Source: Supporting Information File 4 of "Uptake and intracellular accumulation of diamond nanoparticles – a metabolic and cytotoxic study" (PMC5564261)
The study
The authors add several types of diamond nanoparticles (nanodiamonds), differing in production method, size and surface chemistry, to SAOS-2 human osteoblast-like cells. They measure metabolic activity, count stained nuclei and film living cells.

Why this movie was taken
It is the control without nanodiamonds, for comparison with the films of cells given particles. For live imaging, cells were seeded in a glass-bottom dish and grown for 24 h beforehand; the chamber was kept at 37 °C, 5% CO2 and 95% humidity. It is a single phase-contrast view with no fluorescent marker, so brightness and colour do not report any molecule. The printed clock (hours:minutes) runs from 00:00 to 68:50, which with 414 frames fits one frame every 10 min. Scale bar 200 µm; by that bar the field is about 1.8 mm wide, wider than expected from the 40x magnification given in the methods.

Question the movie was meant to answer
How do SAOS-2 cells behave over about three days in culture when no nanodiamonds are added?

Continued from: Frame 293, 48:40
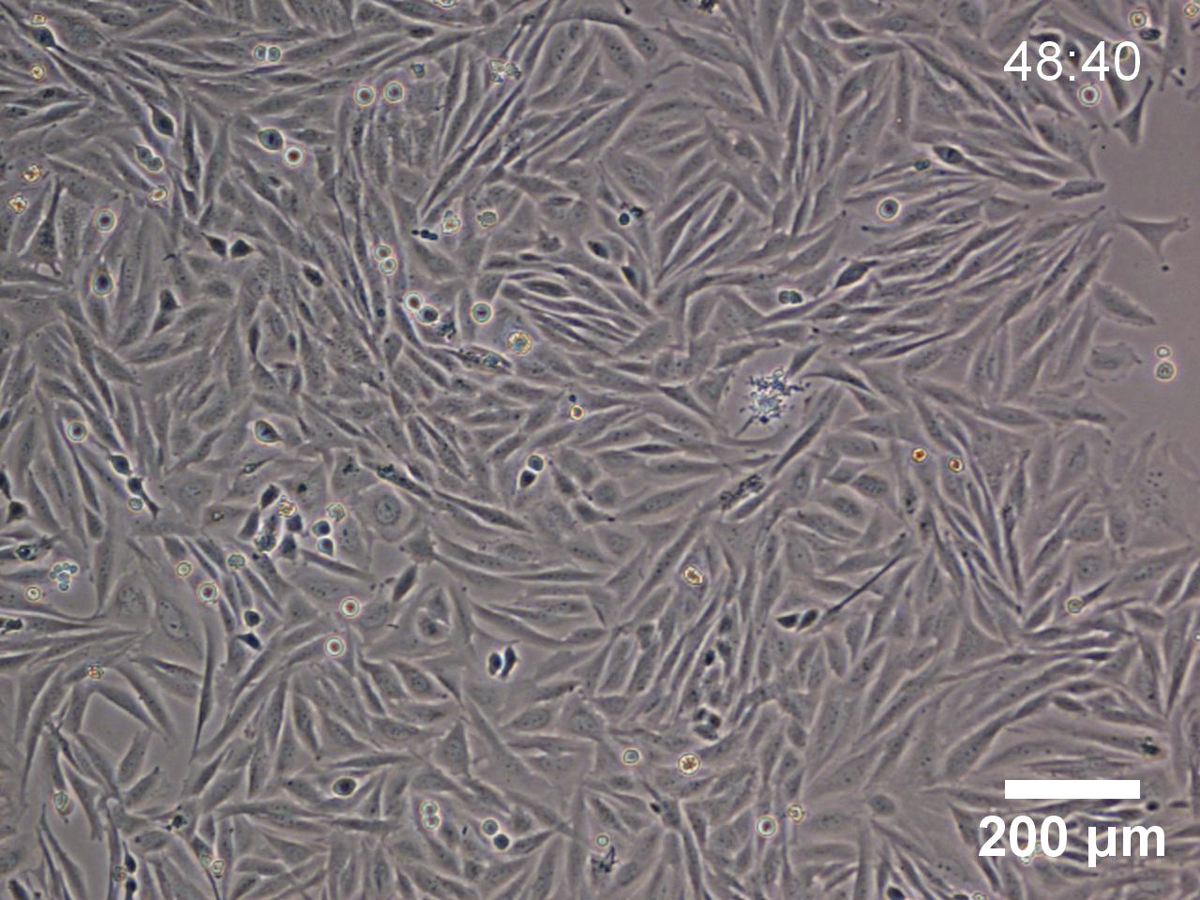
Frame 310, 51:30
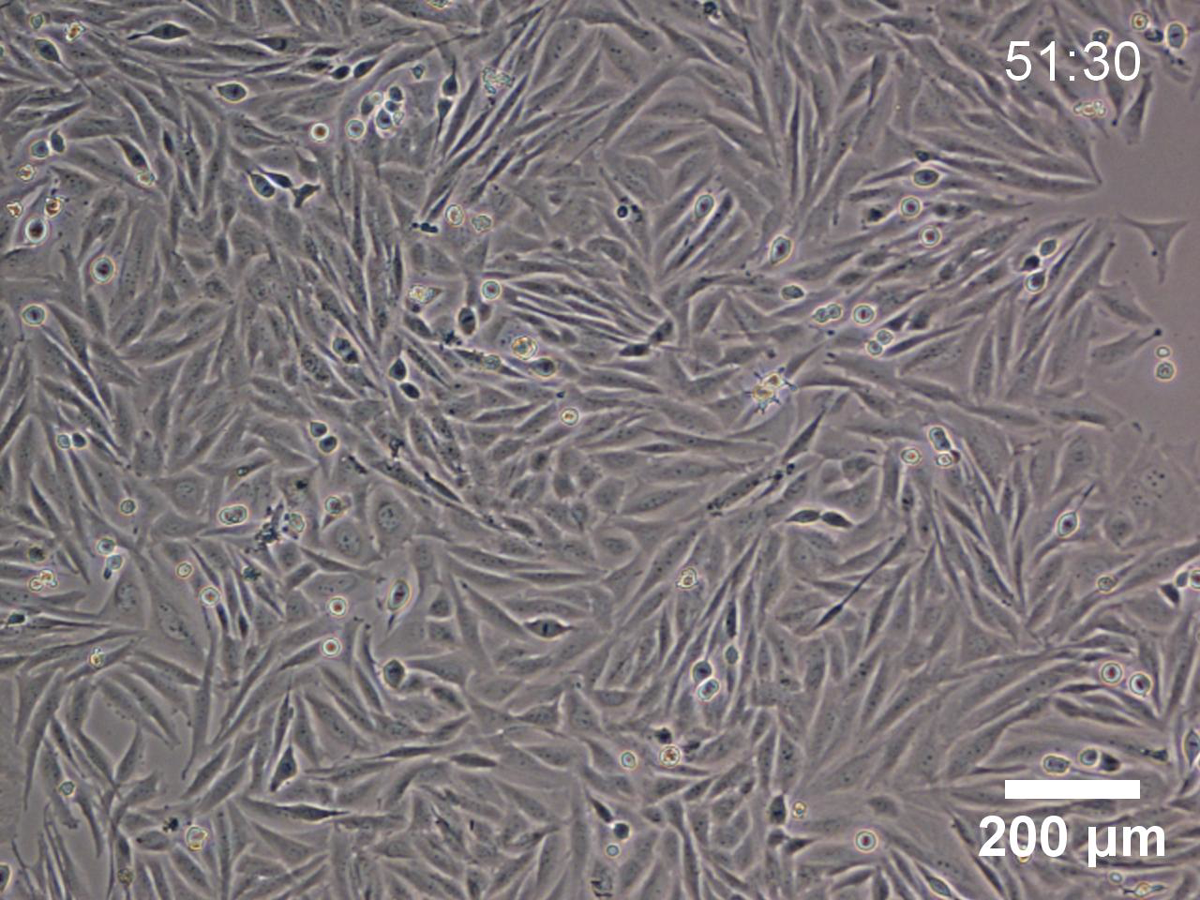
SAOS-2 cells keep cycling in a nearly closed sheet, now with a wave among the aligned spindle cells of the upper-right patch. Several contract from about 49:10, more are round by 50:00, and both flattening cells and compact pairs are present at 51:30, so entry is staggered rather than simultaneous. In the left patch, a triangular cell at 50:30 is round with a dark bar, probably its metaphase plate, at 51:00 and paired by 51:30: with room scarce, mitosis can still be quick.

Death keeps reopening space. A long, granular cell in the left patch collapses into blebs by 49:10, leaving remnants on bared glass that is not fully re-covered by 51:30. Left of centre, a round pair fails to respread and crumples by 50:30, possibly death after division. The giant blebbing cell condenses to a small refractile remnant, strengthening the apoptosis reading. Another cell stays round throughout, so arrest is possible. The right-hand front barely advances.

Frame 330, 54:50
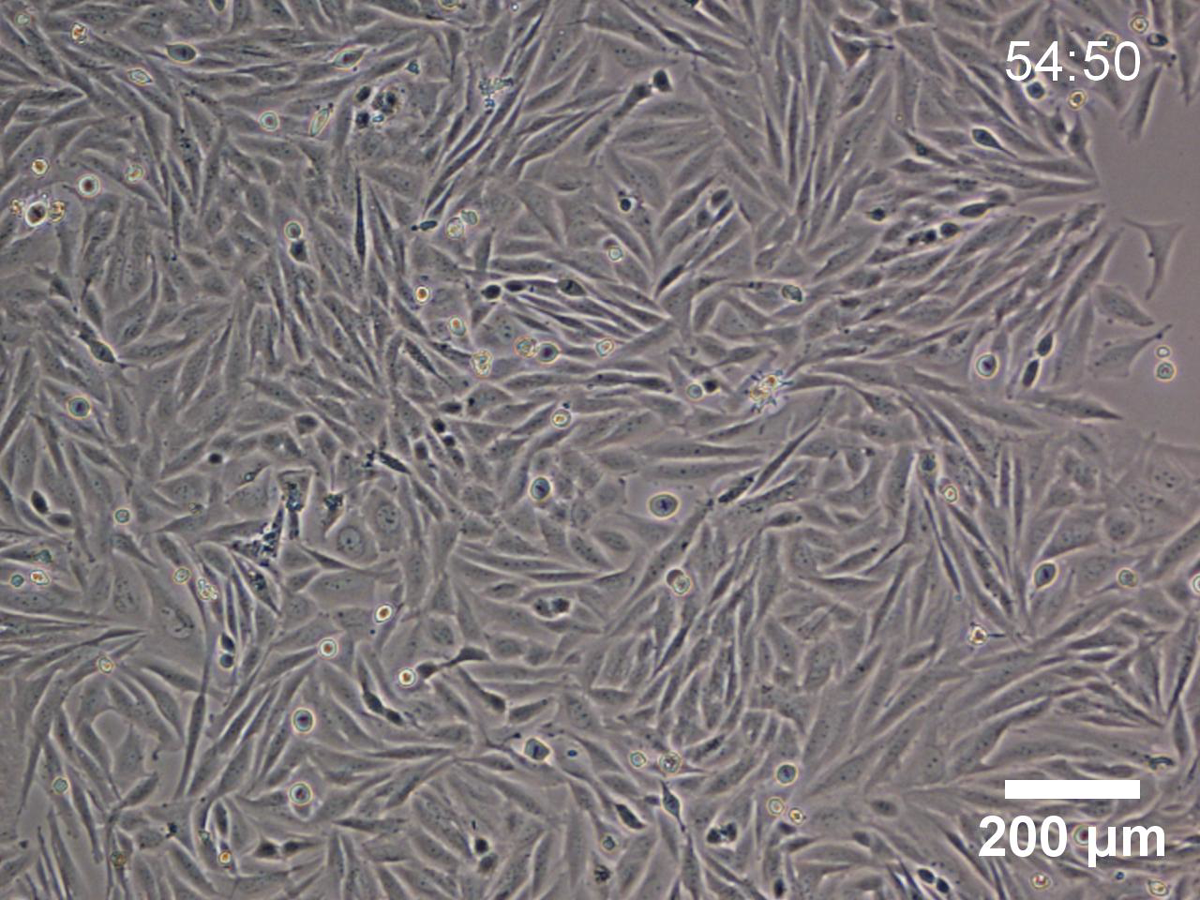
The wave of mitosis in SAOS-2's upper-right patch runs on, with neighbours entering in turn rather than together. A row of four small bodies at 52:00, probably two daughter pairs, is mostly flat by 52:40, when a cell just beyond them contracts; it has split by 53:10. Near the margin, two adjacent cells draw in at 53:40; by 54:50 one has daughters lying end to end while the other is still round. A spindle cell dividing at 52:40 likewise leaves daughters that elongate in line, supporting retained adhesion geometry as the guide that keeps the sheet aligned.

Not every compact cell follows this course. One oval body in the same patch is unchanged throughout and has lain there since at least 43:40, far longer than any division seen here, so a dead or residual cell is likelier than delayed mitosis. Near the centre, an unusually large round cell is probably entering mitosis; its size could reflect polyploidy, and its outcome is unknown.

The giant cell's remnant remains uncleared among living neighbours. The front barely moves, so growth mainly adds density.

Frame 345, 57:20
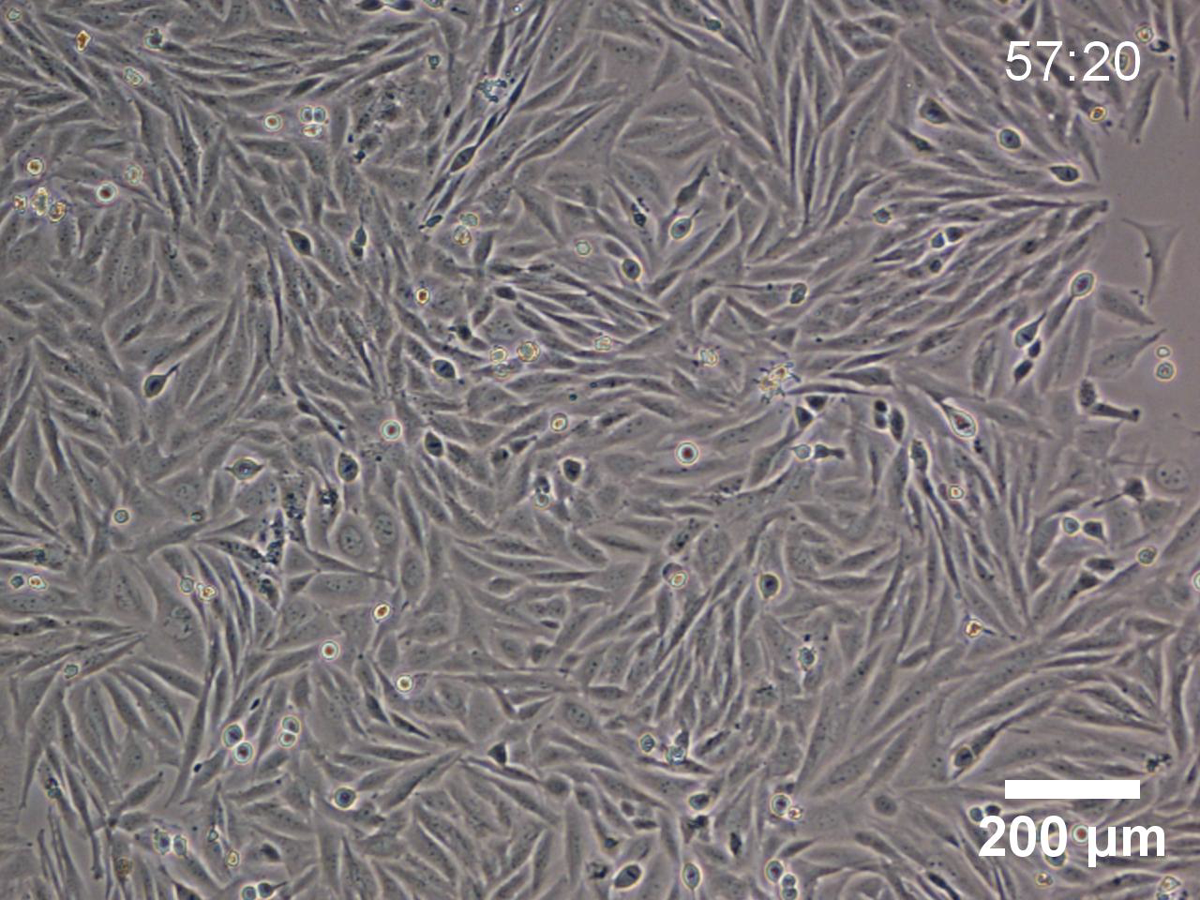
SAOS-2 cells now divide in a broad wave from the upper-right patch to the lower left, so near-confluence still does not visibly restrain mitotic entry. In that upper-right patch, two close neighbours are round at 56:00; one has split by 56:30, the other by 57:00, again staggered. The unusually large round cell near the centre is resolved: it has two daughters by 55:40, so its size did not prevent bipolar division, though ploidy remains unknown.

Below the giant cell's remnant, a round cell becomes several-lobed at 56:30 but leaves two elongating daughters by 57:20. Transient cortical blebbing around cytokinesis is likely, though an overlapping neighbour could add a lobe. Another cell near the centre stays round from 55:40 to 57:20, probably delayed in mitosis, and the oval cell noted earlier still has not changed.

Beside the right margin, a cell is paired by 56:30 and its daughters are re-adhering by 57:20, yet the front itself does not advance.

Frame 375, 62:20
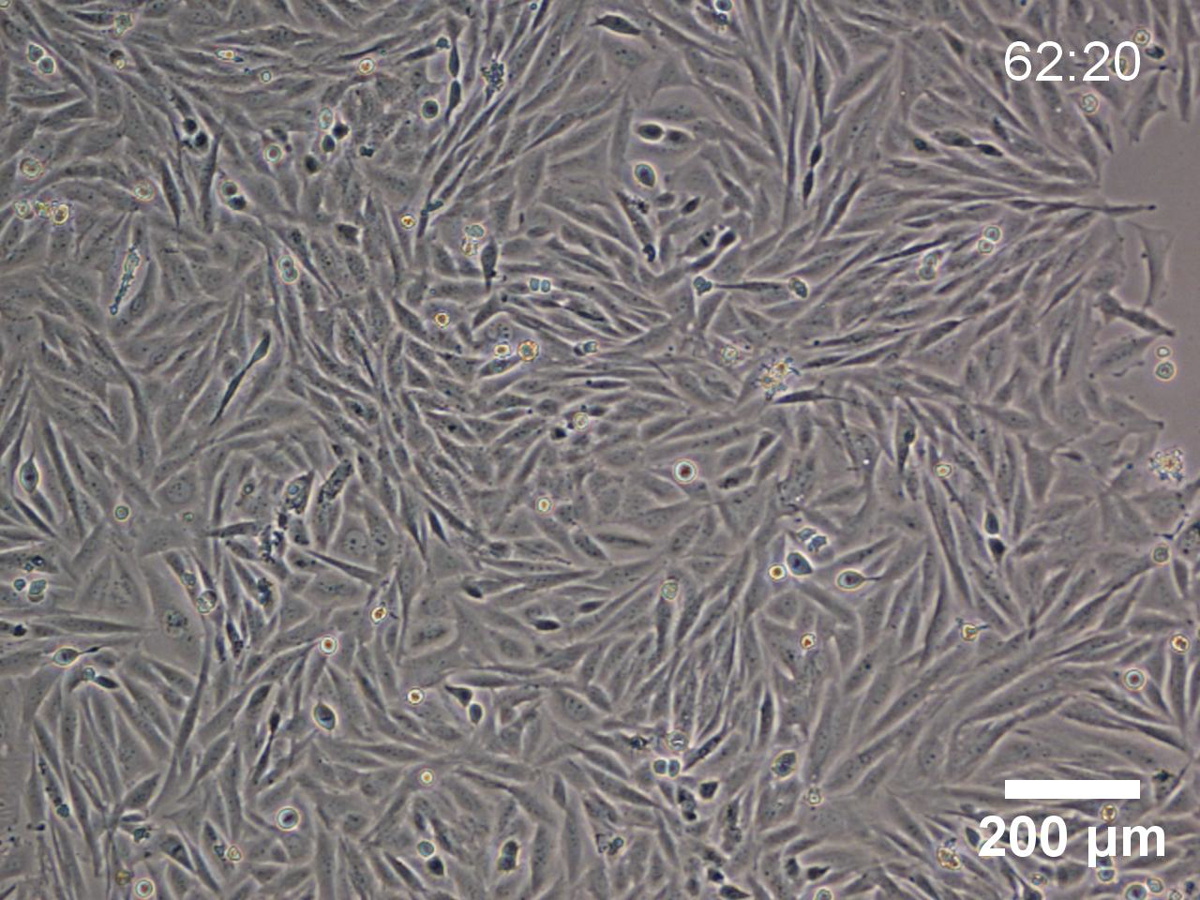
SAOS-2 proliferation and death both continue in the nearly closed sheet, and one death appears to follow attempted mitosis. A broad flat cell with prominent nucleoli, near the right margin, is still spread at 59:00, round at 59:50 and 60:40, and a spray of blebs by 61:30. Mitotic catastrophe is plausible, since rounding came first, but chromosomes are unlabelled and apoptosis could itself have detached it. Left of the aligned right-hand bundle, another cell stays round for hours and shrinks to a small refractile body at 62:20, while a contracted left-patch cell becomes a beaded, granular strip, probably dying.

Delay can still end in division. The cell near the centre that was round from 55:40 becomes two dark bodies by 58:30, and these lie in line and flatten at 59:00. Just below, a different cell rounds by 60:40 and is still single and round at 62:20. Elsewhere division is quick: in the aligned bundle, a cell is paired at 58:10 and its daughters lie in line, flattening, at 59:00.

The front now advances locally. A spindle cell extends about 70 µm further onto glass; below it, an edge cell round at 60:40 has daughters end to end, pointing outward, by 61:30.

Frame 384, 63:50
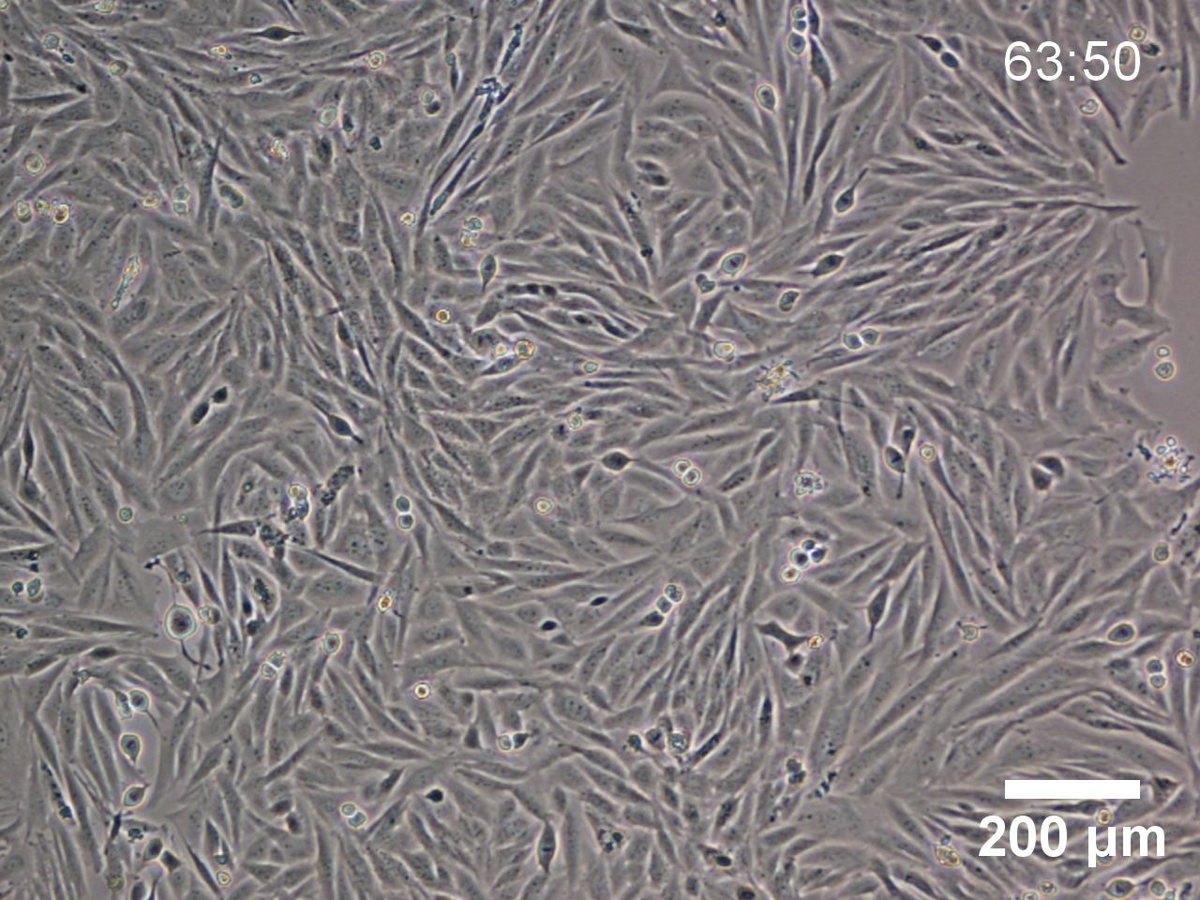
SAOS-2 mitosis is now reopening space in the nearly closed sheet. In the lower-left patch, a very broad cell with prominent nucleoli is still spread at 63:00, narrows by 63:20 and is round by 63:40, anchored by long strands. These are probably retraction fibres and residual adhesions that resist actomyosin contraction. Mitotic entry is likely, but similar giant cells have died at this stage. Just below, neighbours contract one after another from 63:00, baring glass; their outcomes are not yet visible.

Nearby, division remains quick: a long spindle cell has drawn in by 62:40, is paired along its axis at 63:20 and its daughters stay aligned at 63:50.

The cell near the centre that rounded by 60:40 is still single at 63:20 and appears as two bodies at 63:50; division after about three hours is likely, though fragmentation is not yet excluded. To its right, a granular flat cell becomes a blebbed cluster by 63:40, probably apoptotic. At the margin, the leading spindle pulls back slightly while two edge cells below it join in a concave bridge.

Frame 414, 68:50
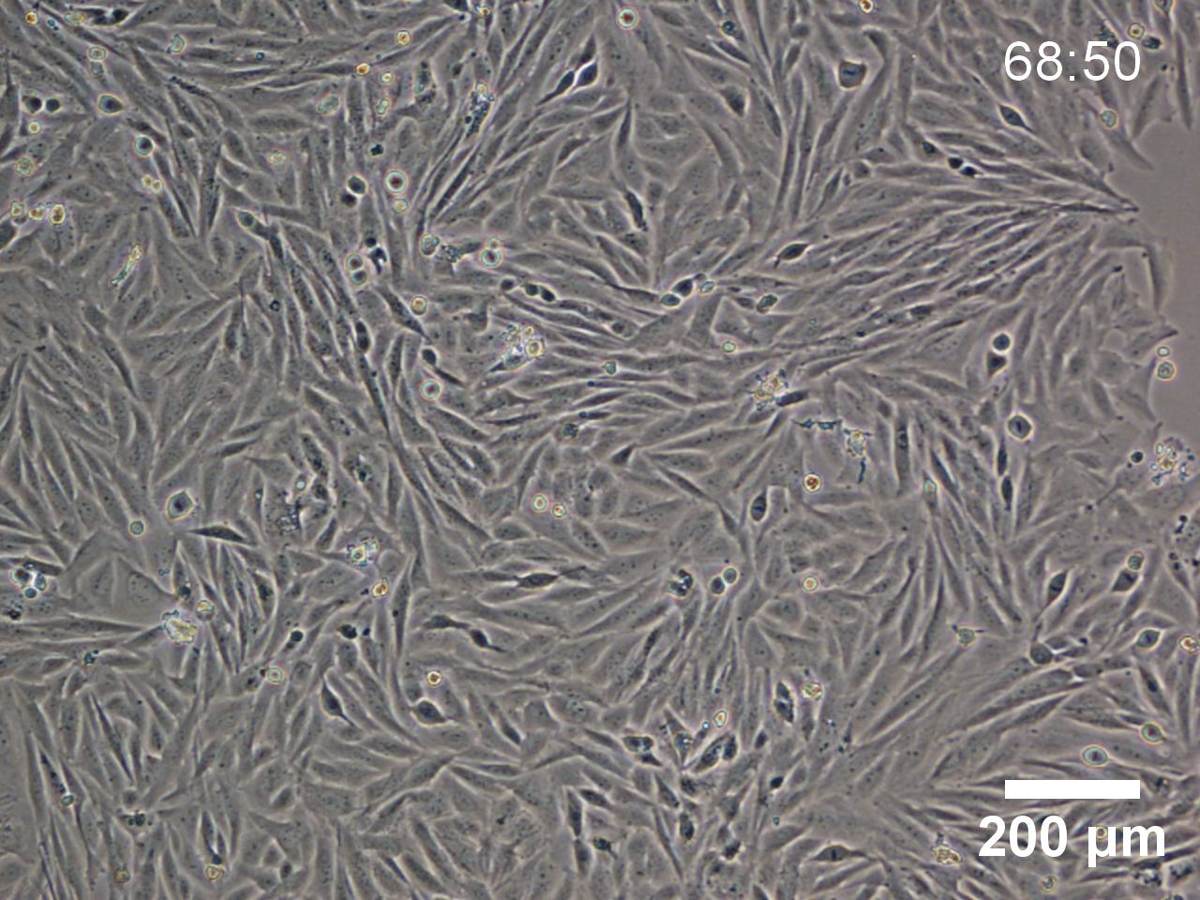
SAOS-2 ends the film as a nearly continuous sheet in which ordinary cells still divide, while several unusually broad ones die after rounding. The giant lower-left cell stays round from 63:40 to at least 68:00 and is a blebbed cluster at 68:50. A broad, flat cell left of centre is round by 67:10 and blebbed at 68:50. A large round cell above it lasts from 64:40 to 67:10 before blebbing by 68:00. Death during prolonged mitotic arrest is plausible, perhaps from polyploidy and faulty spindles, but neither chromosomes nor caspases are labelled.

Delay is not always fatal: the near-centre cell that became two bodies at 63:50 has left two dark, re-adhering daughters by 65:00, so it divided. Smaller cells proceed normally: one spindle cell, contracted at 66:20, has daughters end to end at 67:10, flattening by 68:00. The glass bared by the contracting lower-left neighbours is largely re-covered by 65:30.

The right-hand front gains little. Without nanodiamonds, then, growth, alignment and persistent death coexist, so death alone in treated films would not demonstrate particle toxicity.

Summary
SAOS-2 cells grip glass through adhesions, crawl by protrusion and contraction, and give up much of that grip to divide. At 00:00 they form cohesive patches separated by open glass. Divisions are visible by 01:50 and continue to the end; typically a cell rounds for about half an hour or longer, splits, and its daughters flatten within 30 to 120 minutes. A few stay round for about three to eight hours and still divide (07:20, 12:30, 17:30, 63:50), so long rounding alone does not mean death. Daughters first pack existing patches, then reshape gap edges (20:00) and bridge gaps (23:50), covering much of the central clearing by 32:40. Featureless glass falls from at least a fifth of the field at the start to about 3% by 51:30, when the sheet is nearly closed, with spindle cells aligned in local bundles. Mitotic waves still cross it at 45:30 and 57:20, so crowding does not visibly stop the cycle, consistent with this line's known loss of p53 and RB expression (PMC1977714). The upper right-hand front gains only about 0.1 to 0.2 mm overall. Blebbing deaths, probably apoptotic, recur from the first day, leave remnants that often persist, and include several very broad cells late on.

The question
The movie answers this clearly in qualitative terms for this field. Untreated SAOS-2 cells attach, migrate modestly, divide repeatedly and grow from separated patches (00:00) through gap closure (16:10, 32:40) to an aligned, nearly continuous sheet (51:30, 68:50). Some die throughout, for example at 18:00, 29:20 to 30:40, 48:40 and 68:50, so scattered death in treated films would not by itself show particle toxicity. The answer is only partial for rates: cells were not counted, only individual examples were followed, phase contrast cannot always separate mitosis from death, and one field gives no replicate variation. It also shows nothing about nanodiamond effects, which need matched treated films.

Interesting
Very broad cells often die after rounding (61:30, 68:50), which could mean polyploid cells fail mitosis. Confidence is moderate for the pattern but low for the cause: large cells catch the eye, one unusually large round cell divided (55:40), the giant dying at 48:40 retracted without clear rounding, and ordinary cells too can die after hours of rounding (29:00, 41:30) or divide (17:30). Tracking every cell with H2B and caspase reporters would test it.

Neighbours often divide within an hour of each other (15:40, 45:30, 54:50). Shared ancestry is likeliest, though local mechanical release is possible and chance is not excluded. Lineage tracking with FUCCI, compared against randomised division times, would separate these.

Spindle cells' daughters frequently lie along the mother's axis (04:20, 36:30, 67:10), which could help maintain the aligned bundles. Confidence is fairly high for the individual examples and low for a causal role in tissue order. Measuring division angles against local alignment, then repeating on micropatterns or after perturbing retraction fibres or cortical spindle cues, would test it.

